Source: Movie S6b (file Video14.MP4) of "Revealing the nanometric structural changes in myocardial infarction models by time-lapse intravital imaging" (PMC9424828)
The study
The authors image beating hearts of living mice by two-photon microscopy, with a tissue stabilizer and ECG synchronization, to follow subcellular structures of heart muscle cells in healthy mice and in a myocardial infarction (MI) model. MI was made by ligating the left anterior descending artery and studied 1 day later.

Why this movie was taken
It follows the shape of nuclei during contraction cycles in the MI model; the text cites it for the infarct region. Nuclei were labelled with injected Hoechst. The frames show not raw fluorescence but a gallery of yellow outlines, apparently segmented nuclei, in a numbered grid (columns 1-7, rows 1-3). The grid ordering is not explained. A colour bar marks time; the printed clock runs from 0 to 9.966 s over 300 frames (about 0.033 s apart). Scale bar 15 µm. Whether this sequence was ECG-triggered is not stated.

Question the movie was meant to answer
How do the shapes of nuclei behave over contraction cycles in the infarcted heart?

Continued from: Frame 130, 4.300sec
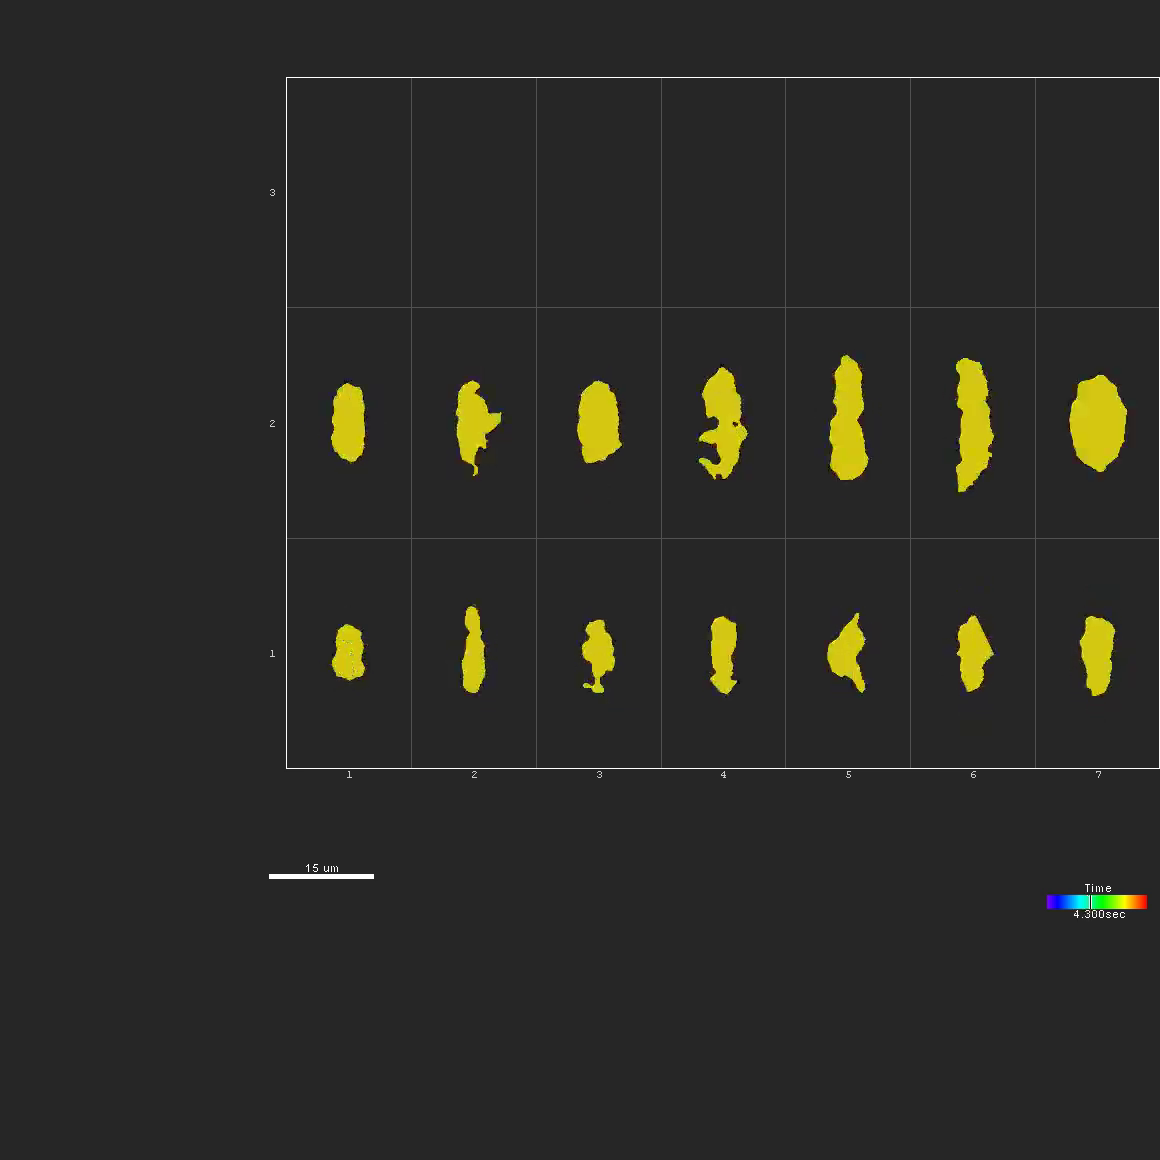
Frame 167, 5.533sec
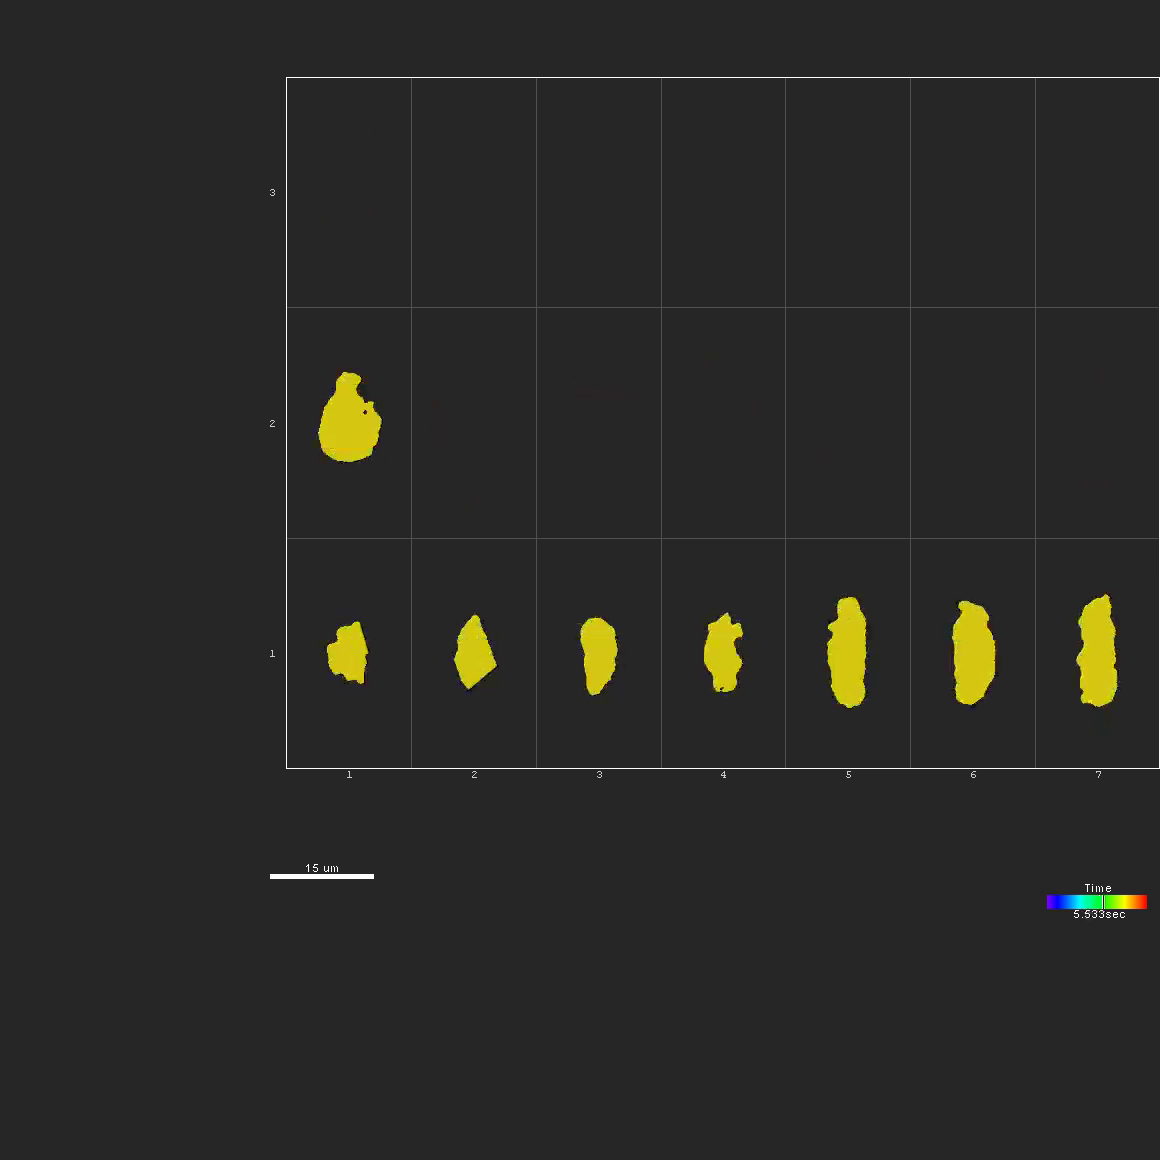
The infarcted wall moves less than in the first 4 s, but it is not still. Detections rise and fall about every half second, with peaks of 14 at 4.30 s and 15 near 4.85 and 5.37 s. They drop to ten near 4.7 s, seven at 5.20 s and eight now. This keeps the earlier timing, so ventilation probably still carries nuclei in and out of the section, and one long diastolic rest looks unlikely. Typical nuclear shape no longer swings with it, staying near 12 by 5 µm, although averaging over twice as many nuclei accounts for part of that calm.

A faster rhythm may also show. Profiles of about 23–27 µm appear briefly near 4.70, 4.90, 5.07, 5.27 and 5.43 s, some 0.17–0.2 s apart, which is close to a mouse heartbeat. Several are thin and jointed, so neighbouring nuclei are probably joined or smeared as each beat moves the wall.

A broad, smooth oval, about 14 by 8–9 µm, recurs through much of this period alongside a rod about 18 by 5 µm. If each is the same nucleus, neither shows progressive rounding, stretch or shrinkage. Now the broadest profile is about 13 by 9 µm with a knob at one end; a changed cutting plane, motion or a joined neighbour could explain this. Ragged outlines remain scattered among smooth ones.

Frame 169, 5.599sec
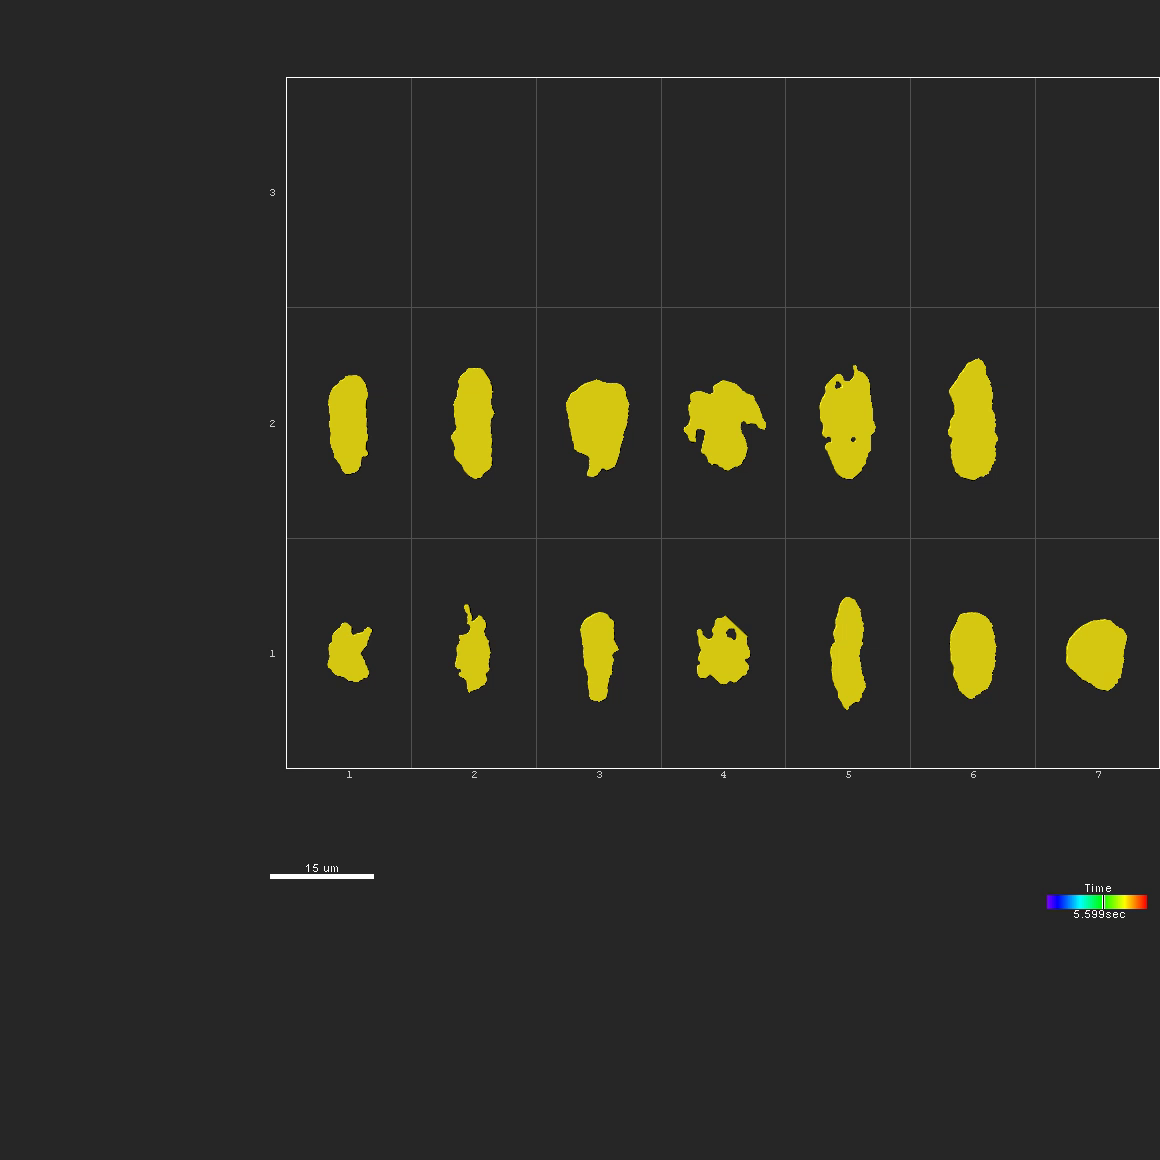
The wall probably settles back toward the imaging plane as a brief displacement ends, since detected nuclei rise from eight to 11 and then 13 within about 0.07 s. Counts were still high at about 5.37 s, so the dip lasted roughly 0.2 s at most. One beat of surviving muscle fits that as well as a breath does, which weakens my preference for breathing.

The broad, knobbed nucleus, about 13–14 by 9 µm, probably appears in all three frames. Its knob switches ends, most simply because the gallery turns each outline, and its persistence favours an attached neighbour or real shape over momentary motion distortion. A long nucleus, 17–19 by 7 µm, also seems to recur over the last two frames, so neither shows clear squeezing or recoil.

Two large ragged profiles persist too, but their notches and holes rearrange between frames, too fast for chromatin. Patchy dye or clustered nuclei may underlie them, with detection redrawing the details.

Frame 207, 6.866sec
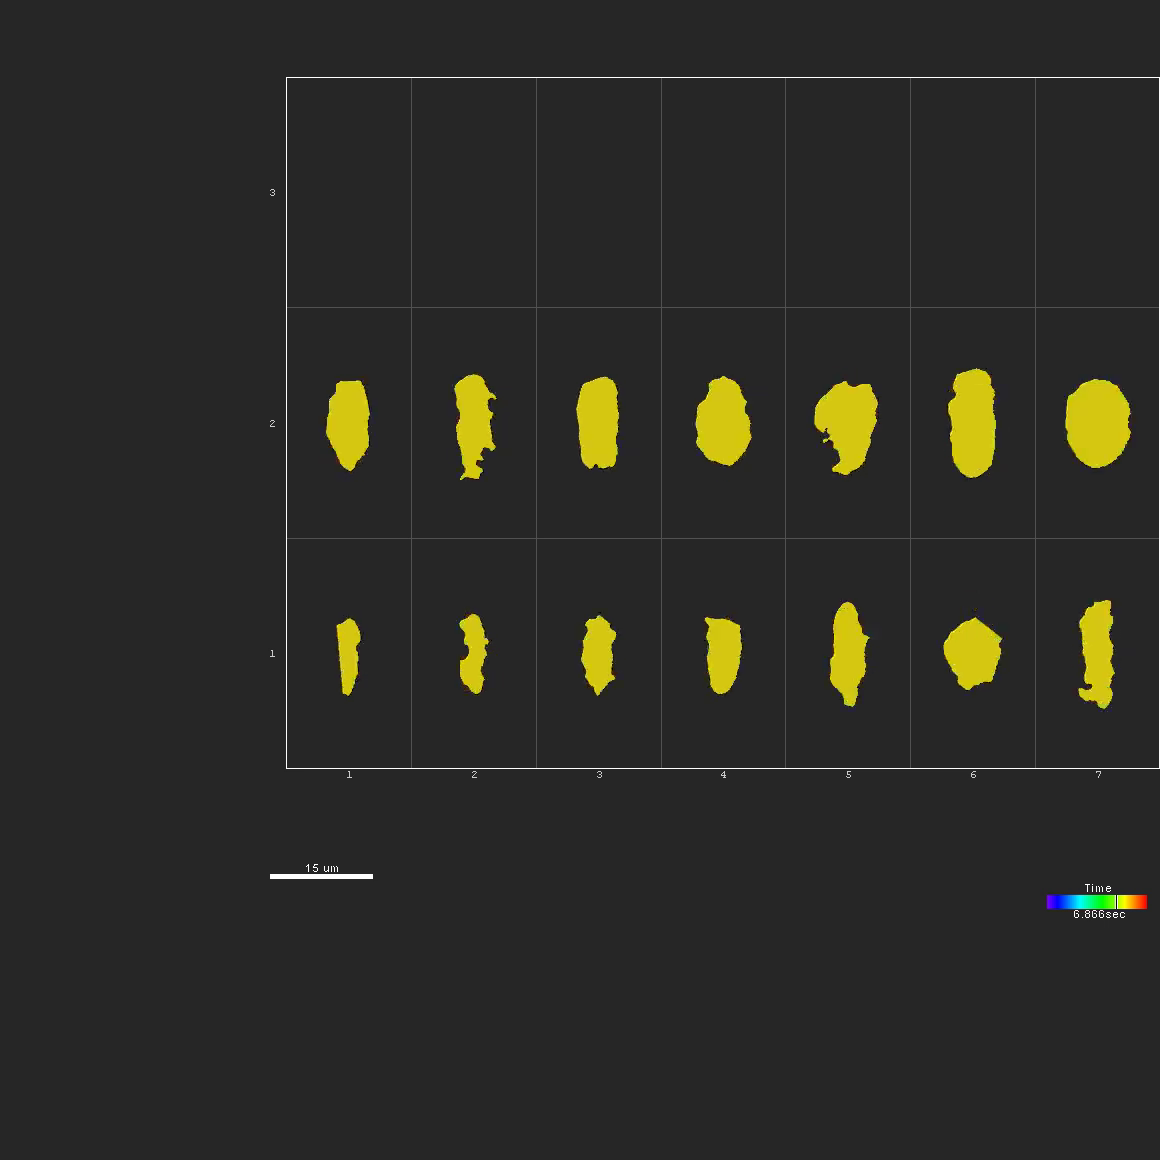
The infarcted wall now shows a beat-like rhythm on top of a fairly steady sample of 11–15 nuclei. For one or two frames at a time, at about 5.90, 6.23, 6.40, 6.57 and 6.73 s, the longest profile reaches 22–26 µm, against about 17–18 µm otherwise. These moments fall on a grid of about 0.167 s, or 6 per second, a plausible mouse heart rate. Surviving muscle is probably jerking the damaged wall at each beat, and the scan records some nuclei as lengthened or joined. That would also explain the narrow-waisted profiles of 6.2 and 6.4 s, possibly adjoining nuclei of one binucleate myocyte.

Between beats the nuclei keep their shapes. A broad oval, about 12–13 by 9 µm, and a smooth rod, about 15–17 by 6–7 µm, recur throughout. If each is one nucleus, there is no lasting squeeze or stretch, as expected of muscle that barely shortens. The oval appears beside a knobbed nucleus at 5.8 and 6.0 s, so these are probably different nuclei.

Profiles are now typically larger, about 64 µm² against 45 µm² before 5.2 s, and wider, about 6 against 5 µm. Real swelling would not be this quick, so a different level of the wall or better focus is likelier. Ragged outlines come and go without progressive breakdown.

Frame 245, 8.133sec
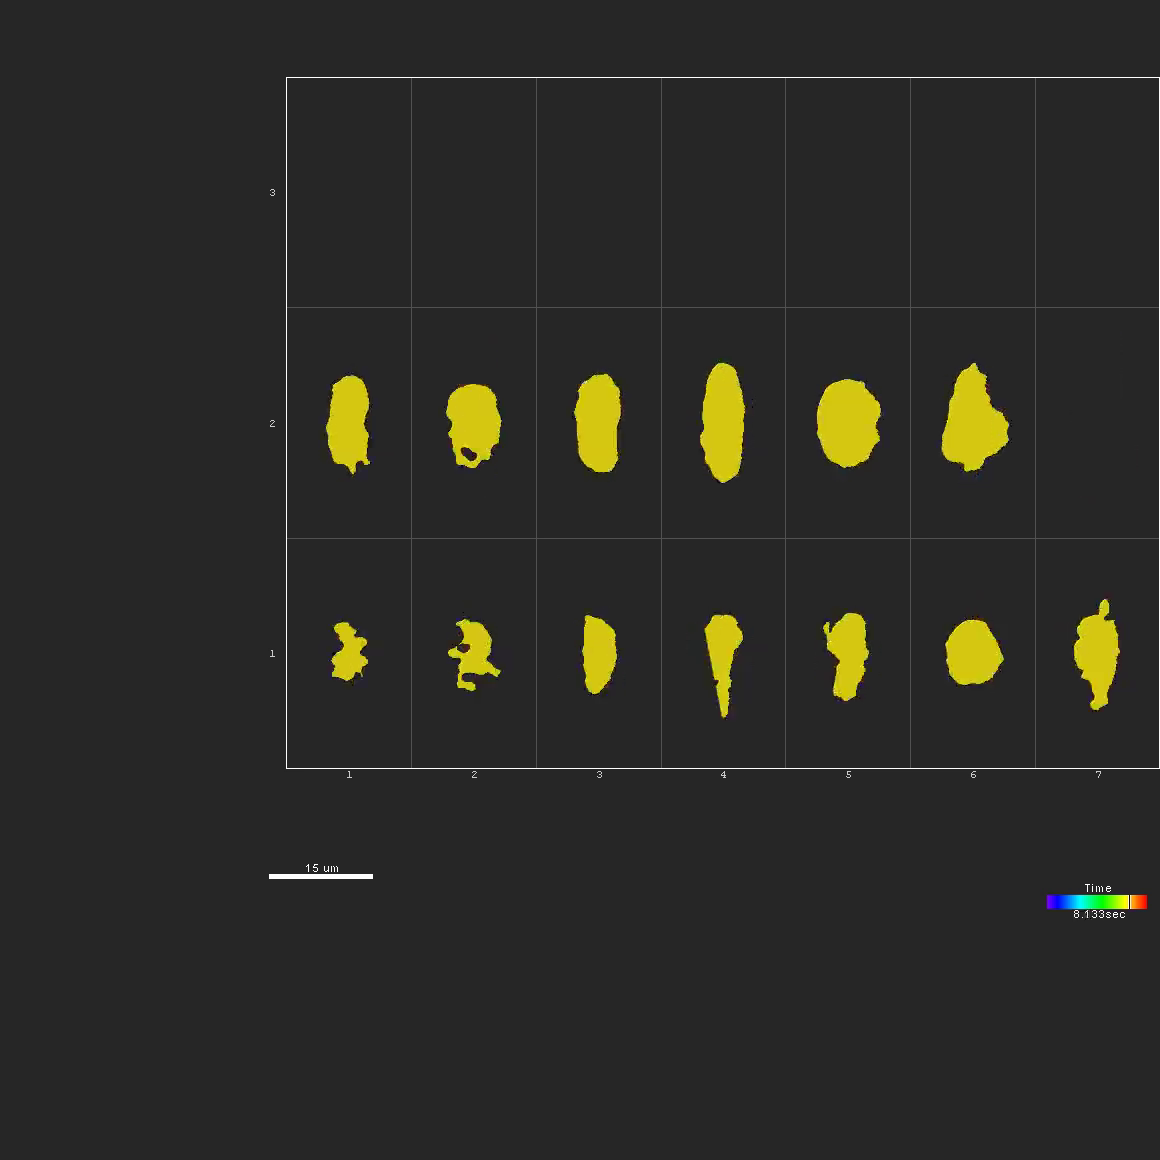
The infarcted wall keeps a beat-like rhythm while the sample stays at 12–15 nuclei. A profile of about 27–29 µm appears at 6.90, 7.07, 7.40, 7.73 and 8.07 s, one or two steps of about 0.167 s apart, and is mostly gone within a frame or two. The timing matches the earlier beat-like moments, so each heartbeat probably moves the wall briefly and stretches or joins the same neighbouring nuclei in the scan. Some beats leave no such trace, so the displacement is probably close to the limit of detection.

Branching outlines at 7.37 and 7.70 s come one frame before the long profiles of 7.40 and 7.73 s. They therefore probably belong to the moving phase of the beat and not to chromatin breakdown.

Between beats the nuclei look unchanged. A broad oval, about 9 by 12–13 µm, is found from 7.3 s until now, close to its size at 6.9 s. A compact nucleus, about 8 by 8–10 µm, also recurs; it could be a myocyte nucleus cut across, or a non-myocyte. If each is one nucleus, neither is squeezed progressively.

The large half-second swings of the first 4 s have not returned. The tissue may have settled against the stabilizer, or a different level of the wall is being sampled.

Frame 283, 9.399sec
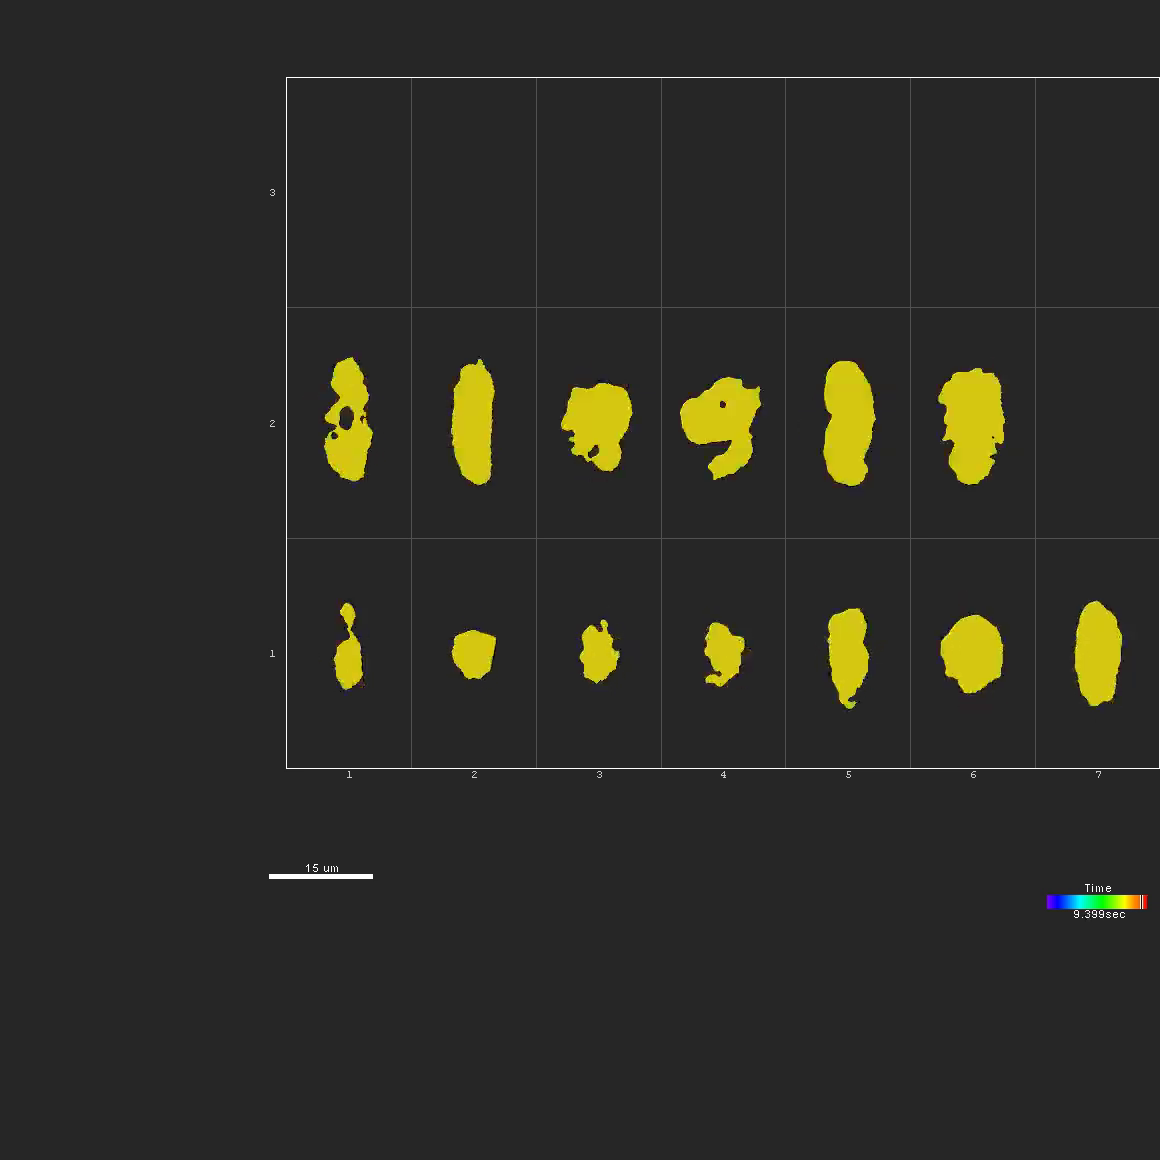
The infarcted wall is moved harder by some beats here. A perforated mass of about 185 µm² appears for one frame at 8.37 s and another of about 165 µm² at 8.70 s. Each is larger than any single nucleus seen so far, and the two are 0.33 s apart, or two of the 0.167 s beats. Profiles near 27–28 µm at 8.23 and 8.73 s and about 25–27 µm near 9.2 s fit the same rhythm. Crowded nuclei at another depth, brought briefly into the section or smeared together as the wall jerks, probably make the mass.

Detections mostly stay at 10–16, but they drop to eight at 9.33 s and recover by now, so the calm is not unbroken. A smooth rod, about 16–18 by 6 µm, keeps recurring between these moments. If it is one nucleus, it is neither squeezed nor stretched lastingly.

Some irregular profiles look more persistent. From about 9.0 s, a deeply indented, hooked outline appears repeatedly, probably two or more touching nuclei, such as a myocyte nucleus beside a curved capillary or interstitial one. A slim nucleus with a small satellite also appears at 9.2 s and now; it could be a neighbour's tip or a chromatin fragment. Leukocytes with lobed nuclei invade day-old infarcts in other studies, but Hoechst outlines cannot identify them, and no breakdown is seen in progress.

